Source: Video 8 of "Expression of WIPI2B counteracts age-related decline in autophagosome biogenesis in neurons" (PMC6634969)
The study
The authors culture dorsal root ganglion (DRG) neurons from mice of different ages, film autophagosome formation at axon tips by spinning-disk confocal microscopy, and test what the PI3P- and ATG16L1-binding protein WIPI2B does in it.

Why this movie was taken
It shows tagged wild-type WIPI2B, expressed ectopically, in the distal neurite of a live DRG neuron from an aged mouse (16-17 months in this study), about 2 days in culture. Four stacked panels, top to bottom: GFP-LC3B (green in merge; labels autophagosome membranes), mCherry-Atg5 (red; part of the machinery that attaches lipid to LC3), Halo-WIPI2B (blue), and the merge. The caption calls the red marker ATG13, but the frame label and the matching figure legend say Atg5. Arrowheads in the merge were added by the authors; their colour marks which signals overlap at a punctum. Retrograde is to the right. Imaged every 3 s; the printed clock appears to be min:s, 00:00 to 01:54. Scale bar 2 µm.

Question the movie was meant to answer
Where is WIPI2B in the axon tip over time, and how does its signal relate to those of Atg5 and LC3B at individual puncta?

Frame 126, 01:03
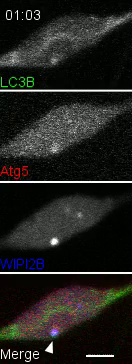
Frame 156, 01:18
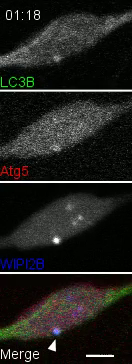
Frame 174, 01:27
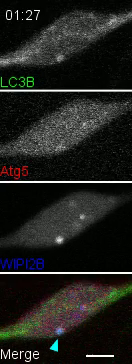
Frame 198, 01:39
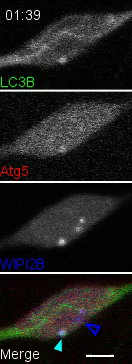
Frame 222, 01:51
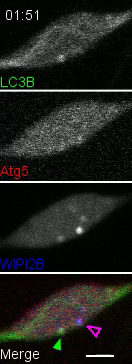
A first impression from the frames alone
WIPI2B sites peak one after another, stepping toward the margin, as if a limiting factor or membrane were relayed. Frames show the outermost patch visible mainly at 01:03-01:21, the inner site strongest at about 01:24-01:42, and the marginal site jumping by 01:45 and brightest by 01:54, when the inner site has vanished. The main site also drops sharply at 01:48. At 01:39-01:48 the sites lie along a loose arc. Established: WIPI2B binds PI3P, made on ER-associated membrane. Inference: one ER tubule or moving PI3P source could seed sites in turn, or sites could compete for the PI3P kinase or other upstream factors; cytosolic WIPI2B stays plentiful. With so few sites, chance order or focus drift could produce the same pattern.

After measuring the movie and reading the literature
WIPI2B sites overlap in time, no clear relay
In one swollen nerve ending, four spots where the autophagy protein WIPI2B gathers are brightest at different times, but they overlap, switch on in a different order and do not clearly trade off from frame to frame, so a relay is not supported, although a shared limit cannot be ruled out from one cell.

The first reader saw WIPI2B sites in one swelling peak in turn, outer, inner, then marginal, and asked whether membrane or a limiting factor passes between them. The decisive tests, many neurites and fast volumes, cannot be run: no other movie of the paper carries WIPI2B. All that follows concerns four sites in one neurite.

The four sites are real, and their brightest moments follow the reader's order: outer about 81 s, inner 90 s, marginal 114 s, the last frame. At 102-105 s the inner site halves while the marginal one more than doubles.

Closer measurement does not support a relay. The inner site turns on at 51 s, before the outer one at 63 s. The outer site returns at 102-111 s, after the inner peak. The marginal site flashes at 78 s while both others are bright. The outer patch lies near the opposite edge. Inner and marginal sites move oppositely in 10 of 18 intervals, close to chance, with a weak negative correlation (-0.33, p 0.10), and all four rise together at 96-99 s.

Some results go the other way. The summed signal of the four sites is steadier than shifted traces predict (P 0.03), and remains so after the main site leaves saturation (P 0.045). Frame-to-frame steps show no such compensation (P 0.5-0.6), so slow opposite trends of the main and marginal sites carry the effect. These are uncorrected tests on one cell; a shared limit stays open, at about 15%.

The better account is ordinary maturation of sites out of step. The main site keeps LC3B while losing WIPI2B, so focus does not explain its fading; the paper plots this course for six events in Figure 6H. The marginal site gains ATG5 in the last four frames. Its LC3B passes noise in one frame only, so its later stage rests on the authors' arrowhead in Figure 6E. The inner site recruits ATG5 with little LC3B; the outer site shows almost neither. Calling them abortive is inference. Focus or shape may explain the inner site's final vanishing, since outer and main sites fall with it.

Figure 9 models a single site, and response images 1-7 hold no WIPI2B imaging. The nearest opened paper, on ATG13 waves at one mitochondrion, already shows successive neighbouring initiations. What is left is a description of two extra weak sites. Cause and coupling are untested.

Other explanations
(1) Competition for a shared limiting input (about 15%, raised after). For: S and M levels correlate -0.82; steady sum, also in unsaturated frames (P 0.045); weak negative I-M steps. Against: S-M steps +0.13 (-0.01 from 84 s), opposite in only 7 of 18 intervals; all sites rise at 96-99 s; I and O gain while S stays flat at 60-63 s, though S is saturated then. WIPI2B itself is not limiting: cytosol 52-55 units throughout. The upstream factor was not imaged.
(2) Spatial relay by an ER tubule or moving PI3P source (about 5%). For: neighbours 0.8-1.3 um apart; the I-to-M exchange at 102-105 s (1 exchange). Against: I precedes O, O recurs, M flashes at 78 s while I and O are bright. No ER or PI3P marker filmed, so untested directly.
(3) Focus or shape change as main cause (about 15%; a likely contributor). For: joint drop of S, I, O by 34-83% at 111-114 s and joint rise at 96-99 s; no volume was shown. Against: S keeps LC3B; M rises as others fall; Perfect Focus used; I's radial profile shrinks in height without clear broadening. For I and O there is no stable reference signal, so defocus is not excluded.
(4) Bleaching: does not fit, as cytosol is stable and M brightens last.
(5) I moving bodily into M: does not fit the frames where both are resolved (78, 81, 87-111 s; at 84 s M is at the noise level).

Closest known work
NEAREST, opened: PMC6739445. In HEK293 mitophagy ATG13 arrives in waves of 30-60 s from different regions of one mitochondrial fragment, and several omegasomes form on one target. Same: successive neighbouring initiations on a similar time scale. Differs: ATG13, a visible cargo, non-neuronal cells.
PMC6634969 (source, opened): same movie; S and M marked as two events.
PMC8143212 (passages opened): models repeated ATG13 translocations as successive phagophore nucleation on one target.
PMC7337497 (passages opened): PI3KC3-C1 and WIPI2 recruit each other in vitro, a possible route to an abrupt switch-on without a neighbour; reconstituted vesicles.
PMC4104028 (abstract only): WIPI2b recruits ATG16L1.
LEFT AS NEW: only a description of two weaker, overlapping WIPI2B sites (I, O) beside two marked events, in one axon swelling. No WIPI2B relay paper appeared in 9 searches of the open part of PubMed Central.

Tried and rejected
Strict O-I-M sequence: onsets give I-O-M and O recurs. Lagged steps (-3 to +3, 42 values): largest +0.58 (S-O) and -0.44, no consistent neighbour pattern. Sum tests: 10 versions; only the four-site sum is below 0.05 in CV, none in step variance; S+I+O without M gives P 0.90 and 0.98. My first explanation, that S saturation produced the steady sum, was rejected by the 84-114 s rerun. In a check the S position at 90 s was taken as I; corrected in a check (S 1.15). A possible weak patch near I at 6-30 s was not counted. Puncta tracking in 3 other movies cannot test WIPI2B.

